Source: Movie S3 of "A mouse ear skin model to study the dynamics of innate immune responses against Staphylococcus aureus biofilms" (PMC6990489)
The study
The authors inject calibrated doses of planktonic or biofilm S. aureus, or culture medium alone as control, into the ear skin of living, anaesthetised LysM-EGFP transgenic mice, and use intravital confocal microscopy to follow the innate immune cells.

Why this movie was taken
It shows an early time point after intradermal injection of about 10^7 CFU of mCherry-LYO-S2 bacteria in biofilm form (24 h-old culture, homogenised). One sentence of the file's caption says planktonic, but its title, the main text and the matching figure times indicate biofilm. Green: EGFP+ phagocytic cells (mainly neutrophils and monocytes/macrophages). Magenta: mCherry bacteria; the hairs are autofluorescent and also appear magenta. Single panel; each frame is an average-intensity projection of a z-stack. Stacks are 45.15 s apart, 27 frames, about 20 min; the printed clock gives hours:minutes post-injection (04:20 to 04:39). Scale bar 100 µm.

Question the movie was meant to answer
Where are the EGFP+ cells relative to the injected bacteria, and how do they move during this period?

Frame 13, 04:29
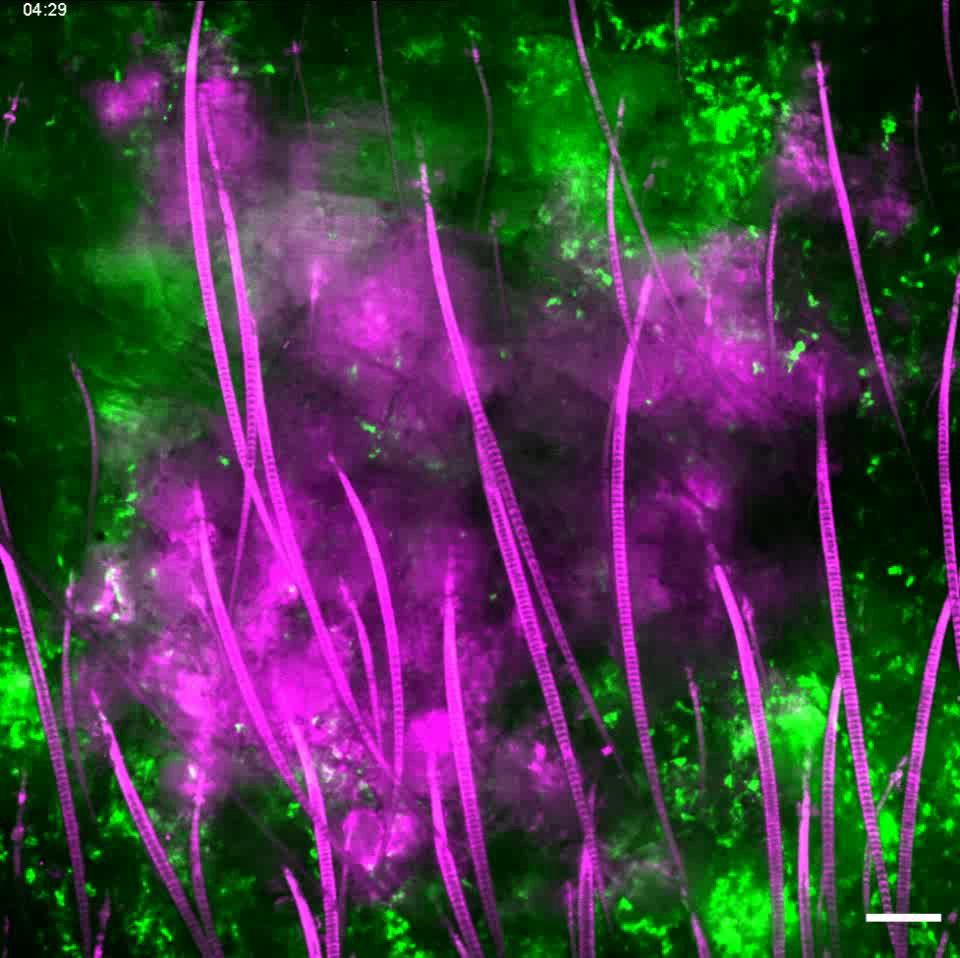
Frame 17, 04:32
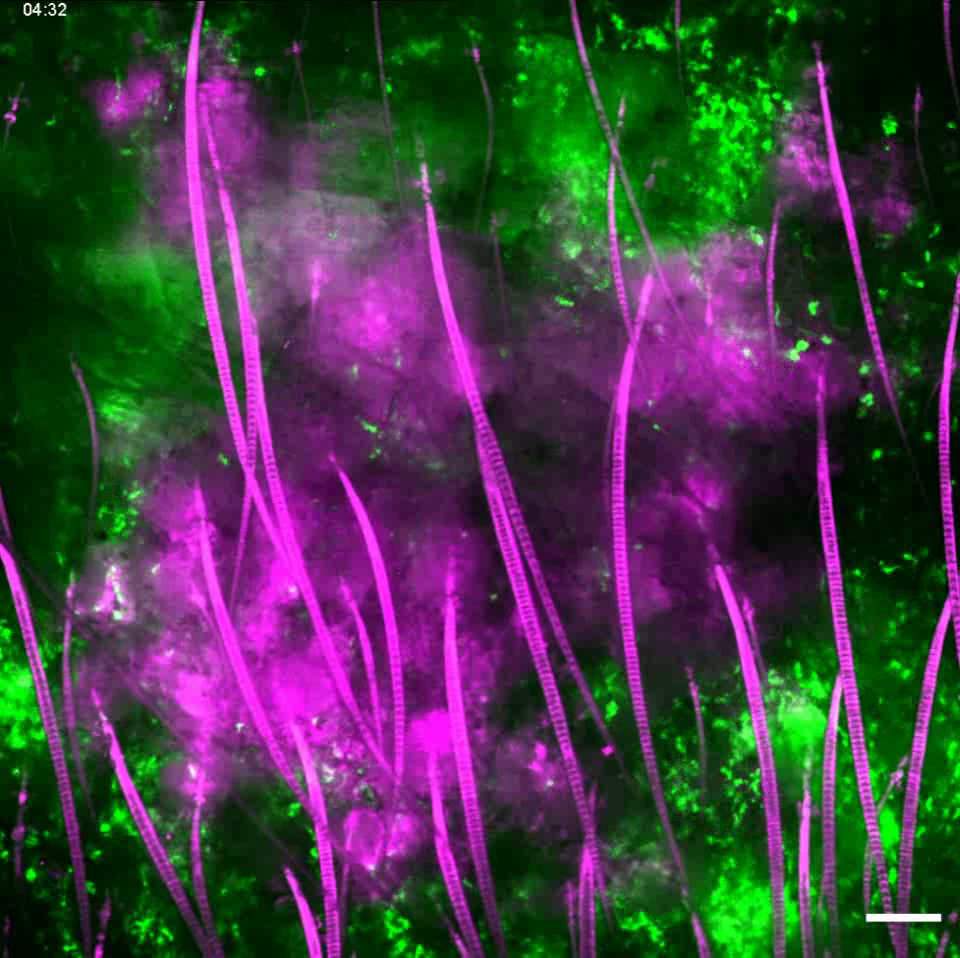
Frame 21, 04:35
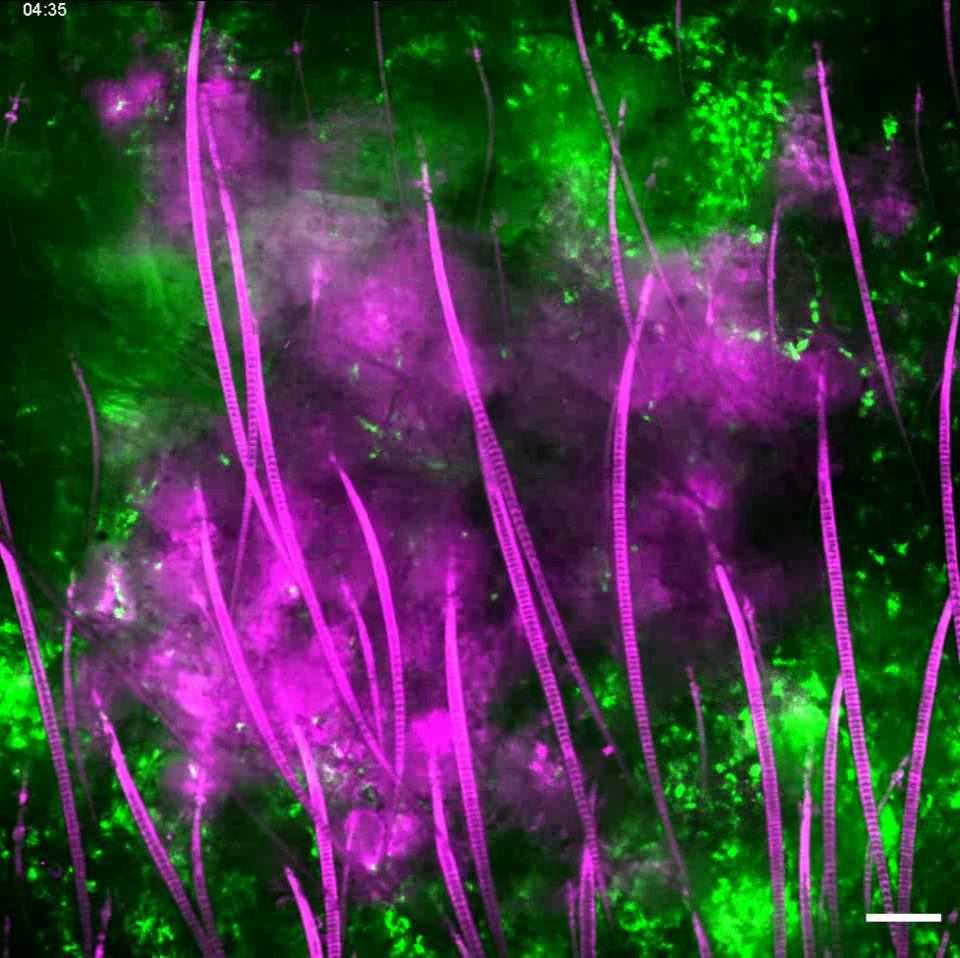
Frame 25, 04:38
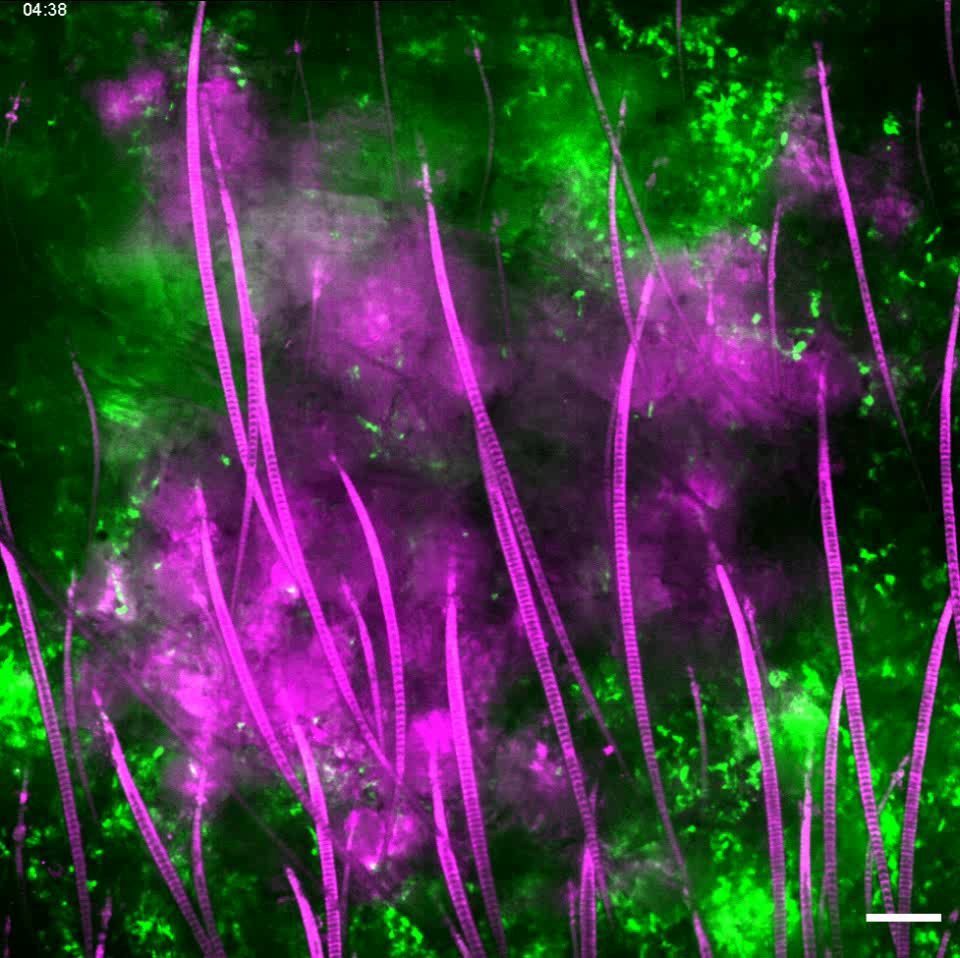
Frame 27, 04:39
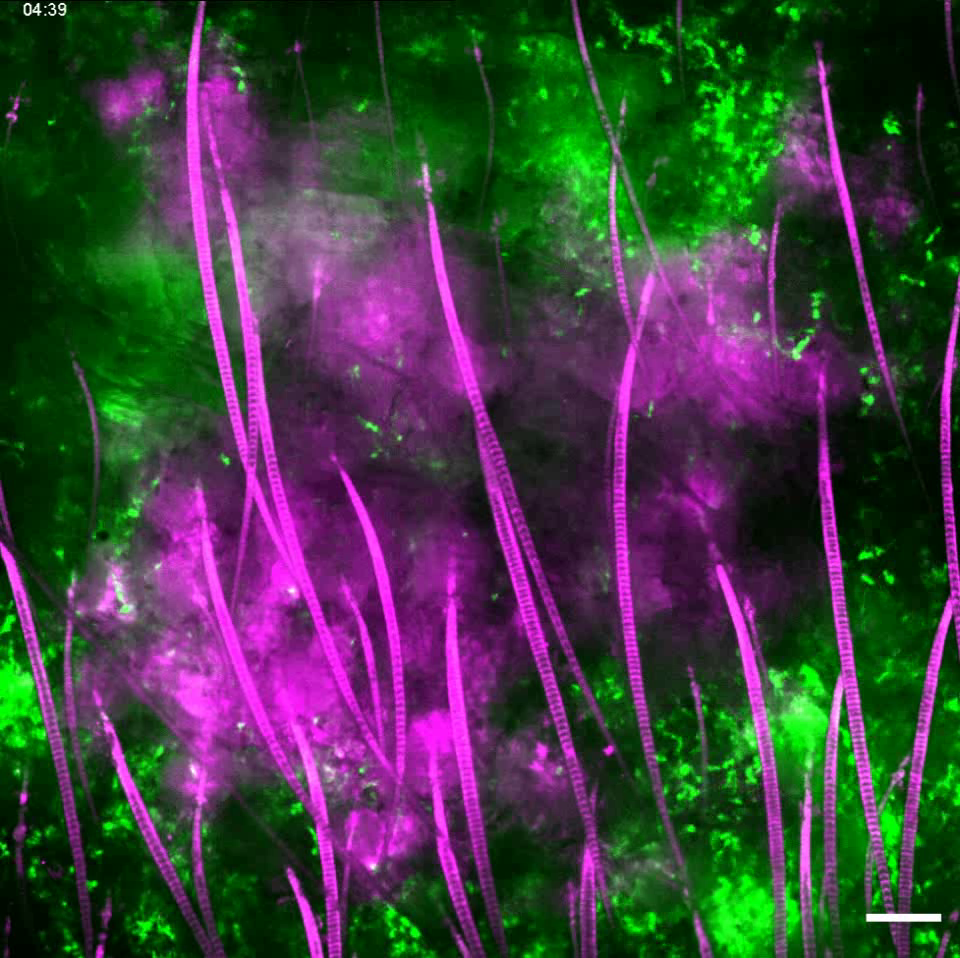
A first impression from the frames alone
A phagocyte enters a small clump, stops in its core for a few minutes, then leaves with the clump still present. Seen: an EGFP+ cell reaches the clump edge at 04:29, pushes in as a thin body, sits compactly in the core from about 04:32 to 04:35, then slides 25–30 µm toward the far side and dims, while the mCherry signal remains. Inference: it may sample or take up a little and abandon the target, possibly after failed engulfment of matrix-bound bacteria. If it carried bacteria away, this could also disperse them. Passing over the clump at another depth would look similar.

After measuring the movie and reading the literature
Phagocyte crosses a bacterial clump, pausing midway
One immune cell in living mouse ear skin moves over or into a small bacterial patch, pauses there for a few minutes, then turns sideways and meets another cell at the patch's edge; pauses of similar length occur in skin injected without bacteria.

What cannot be tested comes first. The movie is an average projection, so neither shared depth nor uptake can be established, and the finding rests on one cell at one clump.

The event itself is real. An EGFP+ cell visible from frame 4-5 above a small magenta patch moves down to its edge by 04:29, stretches to 42-48 µm, and becomes compact over the brightest part of the patch. Core green rises from about 57 to 135-191 in frames 18-21 and is back to baseline by frame 25. The cell then turns about 90 degrees and covers about 19 µm in three frames.

Two parts of the description need correcting. The cell leaves the core, not the patch: at the end it is still inside the outline, meeting a second phagocyte at the rim. And persistence of the bacteria says little, since the patch is about 76 µm across, far too large for one cell.

Nothing measured links the visit to sampling, failed engulfment or carriage. The visited lobe fades to 0.83 of its early value, against 0.81-0.90 in three deposit regions, and the cell shows no more red after contact than before. These negatives are weak and lack a positive control.

The control supports an ordinary reading only in part. The pause of 3.8 min is typical of pauses in bacteria-free skin (median 3.5, quartiles 2.1-4.9 min), and detected pause-and-go tracks number 83 of 124 here, 161 of 246 with planktonic bacteria and 53 of 75 with medium. But when I viewed 10 random control detections, only about 2-3 were clear, so these rates are inflated. Pauses were also slightly more frequent over bacteria, 17 of 22 against 66 of 102 off them, untested for significance. Two similar crossings were seen among 7 other candidates, one in this movie and one in Movie S2. A follicle contribution to the patch is possible.

The paper says a few cells infiltrate biofilm and that contact lowers speed and straightness, read as arrest. It plots track averages; single visits are not described in the passages read. The nearest known result is in vitro: neutrophils take pieces of large aggregates and move away (PMC7568703). Sister studies in the ear report arrest and slowing.

I read this as one case of stop-and-go migration across a bacterial deposit, about 65% likely, with genuine contact or sampling about 25%. Separate z-planes and visit durations over many clumps would be needed to claim more.

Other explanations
1. Real contact, with sampling or partial uptake, then moving on: about 25%. For: halt in the core; slightly more pauses over bacteria; the paper's slowing on contact; in vitro PMNs take pieces of aggregates and move on (PMC7568703). Against: no red gain or local loss, a weak test.

2. Failed engulfment with abandonment: about 5%. The patch is about 76 µm across, so one cell could not swallow it and persistence is not evidence of failure. Not directly testable here.

3. Carrying bacteria away: about 1-2%. No measured support.

4. Passing at another depth: a sub-case of the best explanation, not testable. Green is brightest over the core, mildly against a position deep under dense bacteria (inference); later dimming may be a depth change.

5. Magenta patch partly a hair-follicle unit: possible, and compatible with any of the above. S1 shows small magenta bilobed structures at hair bases, Fig. 4 marks follicle bases in magenta, and a static pale star lies about 14 µm from the halt. The patch fades like bacterial deposits and looks larger than the S1 structures.

6. Two different cells: unlikely; the spot elongates and moves off continuously in frames 21-24. Identity is ambiguous at frames 25-27.

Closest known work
Nearest: PMC7568703 (passages read): human PMNs and bacterial aggregates in vitro; only aggregates of about 5 µm or smaller are consistently phagocytosed; for several species PMNs remove pieces of larger aggregates and move away. Same: visit, remnant left, moving on. Differs: in vitro, uptake seen directly. Left as new: one such path seen in living skin, without evidence of uptake.

PMC6990489 (source, passages read): limited infiltration and arrest on contact, as averages; no single visit-and-move-on event.

PMC8435793 (passages read): same ear model, SH1000; cells arrested at the periphery, few penetrate; lower speed, straightness and displacement. Population values.

PMC7717515 (passages read): biofilm-coated microbeads in the ear; cells slow in contact zones. Population values.

PMC13556241 (passages read): PNAG limits neutrophil motility and penetration in vivo; foreign-body model; no individual clump visits in the passages read.

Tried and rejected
Drift and repeated frames: smooth small drift, no repeated frames; frames 13 and 25 show larger changes and compression blocks consistent with keyframes, but the event runs between them. An upper-right clump was considered as the location and rejected. Stop-and-go detectors in checks missed this event and are not used. The a check version caught it (96 of 124, 178 of 246, 54 of 75). The stricter a check version also catches it, but about 7-8 of 10 random control detections viewed were not clear pauses, so its rates are upper bounds. On/off-bacteria differences were not tested for significance; no biofilm-versus-planktonic difference is claimed. Clump depletion and mCherry carriage tests found nothing but had no positive control, so they cannot rule out small uptake.

